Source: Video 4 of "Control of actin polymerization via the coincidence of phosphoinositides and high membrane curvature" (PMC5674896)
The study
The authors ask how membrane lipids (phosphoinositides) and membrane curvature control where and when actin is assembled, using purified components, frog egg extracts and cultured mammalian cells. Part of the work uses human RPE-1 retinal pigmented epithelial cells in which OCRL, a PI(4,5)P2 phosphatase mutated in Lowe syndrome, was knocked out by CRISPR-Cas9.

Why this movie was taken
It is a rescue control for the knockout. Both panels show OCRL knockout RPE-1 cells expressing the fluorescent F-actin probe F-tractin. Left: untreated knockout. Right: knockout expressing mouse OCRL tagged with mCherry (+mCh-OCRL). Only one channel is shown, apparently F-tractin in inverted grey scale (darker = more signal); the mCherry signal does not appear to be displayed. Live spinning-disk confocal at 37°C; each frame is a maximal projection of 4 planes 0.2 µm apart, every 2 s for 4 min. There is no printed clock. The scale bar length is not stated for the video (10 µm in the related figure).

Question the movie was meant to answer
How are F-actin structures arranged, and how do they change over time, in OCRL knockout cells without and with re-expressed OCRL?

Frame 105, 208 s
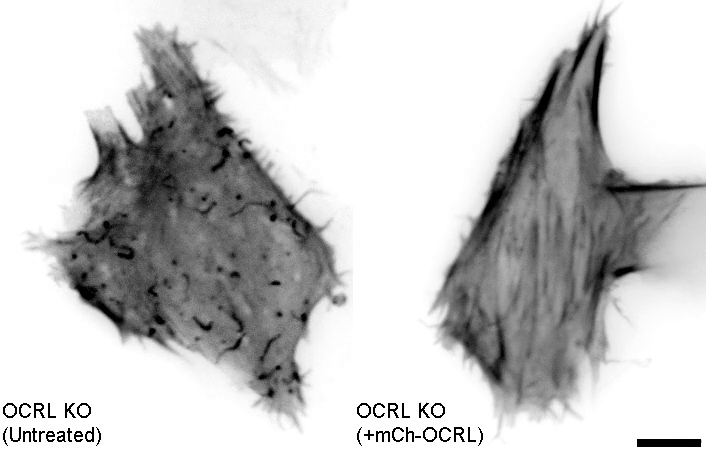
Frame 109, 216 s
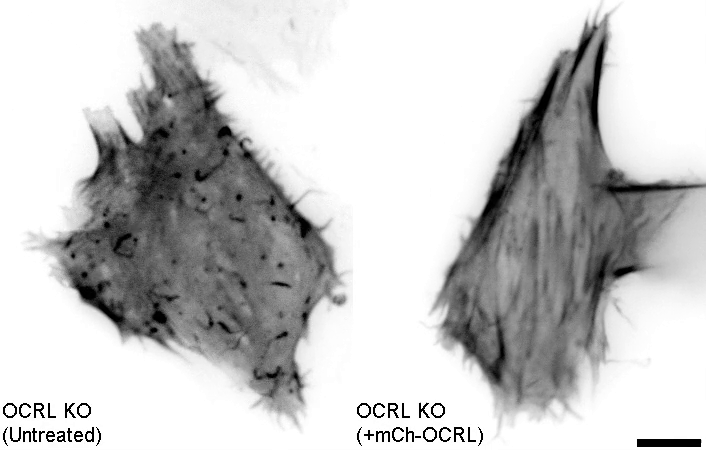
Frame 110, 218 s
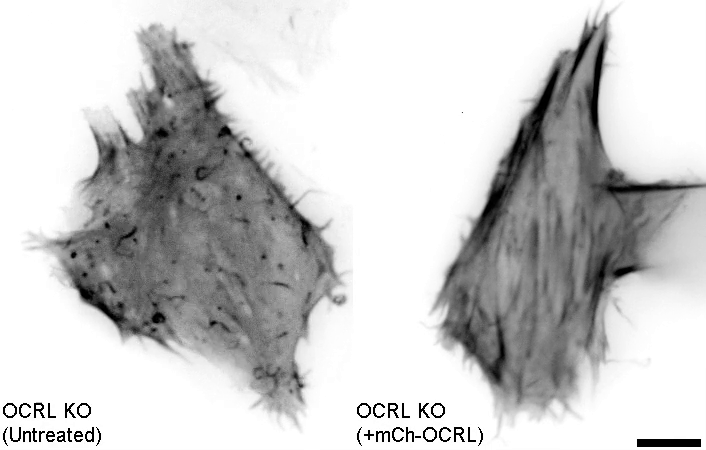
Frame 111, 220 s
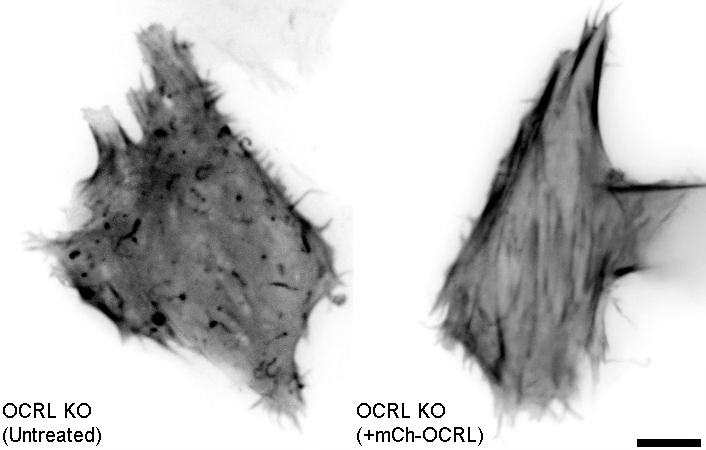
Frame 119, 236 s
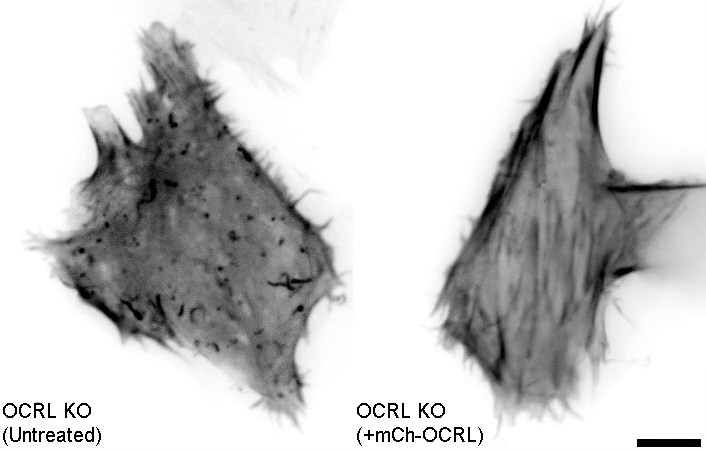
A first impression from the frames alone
A round actin mass swells in place, shows a pale centre, opens on one side and becomes a straight comet. Seen: the mass grows from about 206 s to roughly 2 µm by 212 s (if the bar is 10 µm), has a lighter core at 218 and 226 s, opens by 228-230 s and leaves as a comet by 236 s. It is much larger and slower than the usual spots, which launch within seconds. Known: actin shells around nucleator-coated beads break symmetry this way. Inference: this could be symmetry breaking around an unusually large endocytic compartment or vesicle cluster in a living cell. A tightly coiled comet unwinding remains a fair alternative.

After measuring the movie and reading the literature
Swelling actin ball is a circling comet
In one event in one cell, what looks like a ball of actin that swells, hollows out and bursts open is best read as a single actin comet driving about one and a half tight laps at ordinary comet speed and then leaving in a straight line.

Limits first: this is one event in one cell, with one actin channel. The raw planes and a membrane marker are not available, and up to 104 pixels of the mass are clipped near black.

In cells lacking OCRL, vesicles are pushed about on actin comets; the source paper and an earlier study of patient cells report this. The first reader picked out a mass that seemed different: round, about 2 µm wide, slow, hollow, then opening into a comet, as actin shells do around coated beads.

The mass is there, at the frames and place given. The reading of it fails. Subtracting successive frames shows where actin is added. In a swelling shell it should be added all round the rim. Instead it is added at one patch that travels round the rim: without any tip tracking, and leaving out the frame whose brightness flickers, the patch advances in 11 of 11 steps, 550 degrees, whichever of eight centres is used. None of 300 simulated swelling shells does this. The tip moves at 0.25-0.55 µm/s while circling and 0.20-0.31 µm/s on exit, against a cell median of 0.33. The mass stays local because the comet goes in circles.

The solid look fits clipping: a ring narrower than its own blur fills in. In the one paler frame, 218 s, the mass is an open C; the 'pale core' there is its gap. Later the core widens as older tail fades, and the exiting comet is continuous with the remaining ring. A drawing of a fading tail along the measured path gives similar shapes, though it is emptier than the data at 212-214 s.

Two other events look alike, found by eye and also partly clipped, but with the hole open: in this cell a comet draws a wider circle, runs over its own track and leaves; in Video 6, DMSO, a comet hooks round, closes into a ring and departs straight within 14 s. The full sequence was seen in 1 of 3 other movies. An automatic loop count did not exceed its shuffled null and missed the target event, so I do not claim that circling is more common than chance.

Figure S5 F of the paper plots this cell's full time course with looped tracks. Curved paths of actin-propelled particles are known. Why this comet turns, and what sits at its tip, is untested. The finding is most likely an ordinary comet, made to look like a shell by circling and clipping.

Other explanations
Symmetry breaking of an actin shell round a large compartment (0.03). For: filled mass at 212-216 s, pale core, opening. Against: it predicts rim-wide growth, then one rupture; instead the addition point goes round in 11 of 11 steps and 0 of 300 simulated shells do this, with an open C at 218 s. The simulated shell was only one simple design. 
Two or more comets crossing, or vesicles of a cluster launching in turn (0.03). For: a second short streak near (154,304) touches the mass at 230 s, and gain is less one-sided at 210-212 s. Against: one continuous path accounts for nearly all the gain. 
Display artefact only (under 0.01): frame 110 flickers and clipping fills the ball, but the rotation holds with frame 110 left out. 
Focus change: sharpness nearby is 3.59-4.11 in 8 of 9 sampled frames and 3.30 in frame 110; it cannot produce an ordered rotation.

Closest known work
Nearest: PMC5674896 (source, passages and figures opened): the same cell; comets reported, looped tracks plotted in Fig. S5 F. Left over: only that this one ball-like mass is such a looping comet. 
PMC4358339 (opened, passages): Lowe syndrome fibroblasts, N-WASP/Arp2/3-dependent comets on clathrin- and SNX9-positive vesicles that rocket through the cytosol; no loop analysis in the passages read. 
PMC3486854 (opened, one passage): actin-propelled beads; more filament attachments give highly curved trajectories, and curvature falls with bead size; a different system. 
PMC2738636 (opened, passages): symmetric actin shells round beads crack and launch; the process first proposed, not what is measured here. 
PMC5483015 (opened, passages): actin shells round 1-2 µm endosomal compartments with actin bursts lasting minutes; similar look, different dynamics.

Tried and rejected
Integrated signal over time: unusable because of clipping and merging. 
Compact-blob search in four movies: 1 hit in the main movie, and it missed the target event, so its absences count for nothing; one V6 hit led to the ring in a check. 
Loose automatic loop count: about 60 listed in this cell, not trusted in a crowded field. Stricter count against a sign-shuffle null: 4 loops, null mean 1.89, maximum 6; it also misses the target because of the flicker at frame 110. This goes against any claim that circling is more common than chance, and none is made. 
One-sided gain alone: a spot darkening in place gave R 0.44-0.96, so this measure does not discriminate; the ordered rotation does. 
My earlier statement that the comparison events are unclipped was wrong: both are partly clipped. 
Literature searches on curved or circular actin trajectories gave little of direct use.

